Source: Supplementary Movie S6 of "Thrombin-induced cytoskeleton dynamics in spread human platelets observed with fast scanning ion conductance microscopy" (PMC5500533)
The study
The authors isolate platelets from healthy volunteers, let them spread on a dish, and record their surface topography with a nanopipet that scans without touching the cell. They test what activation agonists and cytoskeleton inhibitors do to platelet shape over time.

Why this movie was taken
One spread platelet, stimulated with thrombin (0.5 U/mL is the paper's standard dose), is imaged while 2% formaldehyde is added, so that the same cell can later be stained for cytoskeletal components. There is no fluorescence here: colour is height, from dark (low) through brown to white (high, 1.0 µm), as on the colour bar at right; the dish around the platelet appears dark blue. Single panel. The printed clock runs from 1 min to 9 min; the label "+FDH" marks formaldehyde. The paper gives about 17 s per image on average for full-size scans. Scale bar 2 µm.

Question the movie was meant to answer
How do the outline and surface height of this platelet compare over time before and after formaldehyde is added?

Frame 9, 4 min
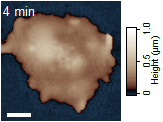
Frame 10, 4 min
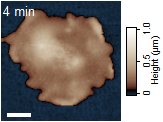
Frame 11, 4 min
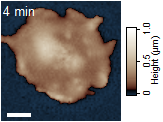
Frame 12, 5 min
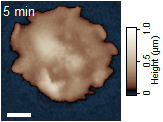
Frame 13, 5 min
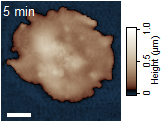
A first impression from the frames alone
One chain of raised structures seems to run from a marginal tip to a lasting peak on the smaller central rise. Frames: a raised tip (frame 9) is followed by a raised rim next to it (10), a rim further along the same edge (11), a large fold about 0.7 µm high reaching inward (12), two mounds (13), a compact peak about 0.8 µm high (14), a ridge (15-16), and a peak sitting on the smaller central rise (17). The notes describe these steps one by one. Taken together they suggest that material raised at the edge is moved inward and kept. Most marginal folds vanish within one interval, but this relief stays tall for four live images. It also slows down: the fold remnants shift about 1 µm per image, while the peak creeps roughly 0.3 µm per image toward a fixed point. Inference: fast carriage by actin flow or fold-over in the thin sheet, then slower gathering by contraction or docking at the organelle-rich centre. Inward ruffle movement is known in other spreading cells; capture of a fold by the platelet centre would be less ordinary.

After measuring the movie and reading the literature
Folded platelet edge seems to move inward
In one thrombin-stimulated spread platelet, a fold near the edge is followed by raised spots further and further inward and, about a minute and a half later, by a peak on a central bump that was already there; the paper already reports that edge waves can leave moving bumps, and whether the centre keeps the material is untested.

Capture of a fold by the platelet centre, the unusual part of this finding, is not shown. It rests on one event, and formaldehyde arrives after three tall live images. The tests needed (the same fold followed without fixation, faster scans, live labels) cannot be run on these data. The available check went against it: 0 of 2 measured folds in movie S2 left a lasting rise at the core. Fold area at the rim did not predict later core height beyond chance, and that core was already thickening before folds appeared.

What is seen is narrower. In frame 12 a fold 0.68 µm high stands near the lower-left margin. Mounds (13), a 0.80 µm peak (14), a ridge (15-16) and a peak on the smaller central rise (17) follow. Excess volume stays at 0.56-0.59 µm3 through frames 12-14 while the feature shifts about 1 µm per image and the margin behind thins. At 22 s per image that is about 45 nm/s, then 5-22 nm/s, near the published averages for edge waves and dorsal protrusions. Volume then jumps 35%, the last step is not slower, and the claimed start in frames 9-11 does not match in place or volume.

Inward-moving folds appear in 2 of 5 other movies: S2 after thrombin (2 of 2 measured events) and S5c. In S5c the fold ends at the retracting margin. In S2, height changes propagate inward better than outward after thrombin (0.48 against 0.11), not before (0.14 against 0.11). That is one cell, and edge retraction could contribute. The paper states that no preferred direction could be identified, so this deserves a check in more cells.

The source paper reports protrusions evolving from a disappearing wave, shows it in Supplementary Fig. 1d, and prints this sequence in Fig. 5a. Its staining of this cell puts a dynein cluster under the final peak and no bright F-actin there. Both rises predate the event, so the stain does not identify the added height. Cytochalasin D and dynein inhibitors quiet the cell; blebbistatin and Y-27632 do not. Those are whole-cell measures, so the cause of this movement is untested, but they do not favour contraction. Supplementary Fig. 6, stills of this experiment, was read only as a caption because no calls remained.

My reading: a known wave-to-protrusion event, probably carried inward and probably stopped in passing by fixation.

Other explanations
1. Passing protrusion halted by formaldehyde, no capture: about 55% as the account of the 'kept' part. For: protrusion lifetime averages near 95 s (Fig. 2c), the peak was tall and live for three images, and 0 of 2 measured S2 folds left a lasting gain in core height. Against: none decisive; the movie ends in fixation.
2. Organelle or granule cluster pushed up from below as main source of the final peak: about 25%. For: a dynein cluster lies within about 0.1-0.2 µm of it by eye and F-actin is not bright there. Against: both rises carry dynein clusters and both predate the event, so the stain marks the rise and cannot assign the added height; focal plane and ethanol post-fixation limit the actin negative.
3. Fold, mounds and peak arise independently in place: about 20% for frames 12-14, more for 14-17. For: 1 µm jumps between images, two mounds becoming one peak, 35% volume gain. Against: flat volume in frames 12-14, collinear path, margin behind thins.
4. Drift, saturation or repeated frames: below 5%. Body stable to about 1 px in frames 1-10, heights below saturation, no repeated images. Drift in frames 13-17 could not be measured well because new relief enters the window.
These overlap: 1 can be true together with 2 or with inward carriage.

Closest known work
Nearest paper opened: PMC5500533 (source). Same: waves leaving dorsal protrusions, same speed ranges, this very sequence printed in Fig. 5a. Left as new: a possible inward bias (1 cell, against the paper's statement of no preferred direction) and possible retention at a central rise (1 event, not shown). It is the only paper opened.
Seen only as search abstracts: PMC2535565 (actin retrograde flow fast in lamellipodium, slow in lamellum; not platelets); PMC8042924 (Rac1-induced dorsal ruffles; not platelets); PMC11507850 (ruffle review; the attempt to read it was refused, calls exhausted); PMC12355061 and PMC11961229 (later platelet SICM; abstracts do not mention fold capture). Six searches, open PMC abstracts only, so absence from print is not established.

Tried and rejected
Against the reading: (a) tip-to-rim link, frames 9-11, fails in place and volume. (b) Smooth slowing fails (0.37, 0.12, 0.49 µm). (c) Volume jumps 35% at frame 15. (d) Smaller rise was already growing before the event. (e) S2 fold volumes are not conserved. (f) Rim-fold area does not predict later S2 core height: best r 0.30 over lags 0-7, circular-shift null 95% 0.38; r is negative at lag 0 (-0.19). (g) S2 core rose from 0.37 to 0.45 µm in frames 41-80 while rim folds were nearly absent (0.00-0.01 µm2), so thickening does not need folds. (h) After the S2 frame 165-168 fold the core went from 0.71 to 0.70, then 0.64 µm; after the frame 99-103 folds it rose from about 0.56 to 0.62, then fell to 0.59 µm. (i) S5c: the central ridge of frames 3-8 fades by 9-10, and the fold of frames 14-18 ends at the margin. (j) No bright F-actin at the final peak.
Method notes: first S2 core measure failed on an empty mask and was replaced; event-window drift correction not used; Figure 5 staining read by eye. Not run: the same sector test in other cells, including S1b, S4, S5.

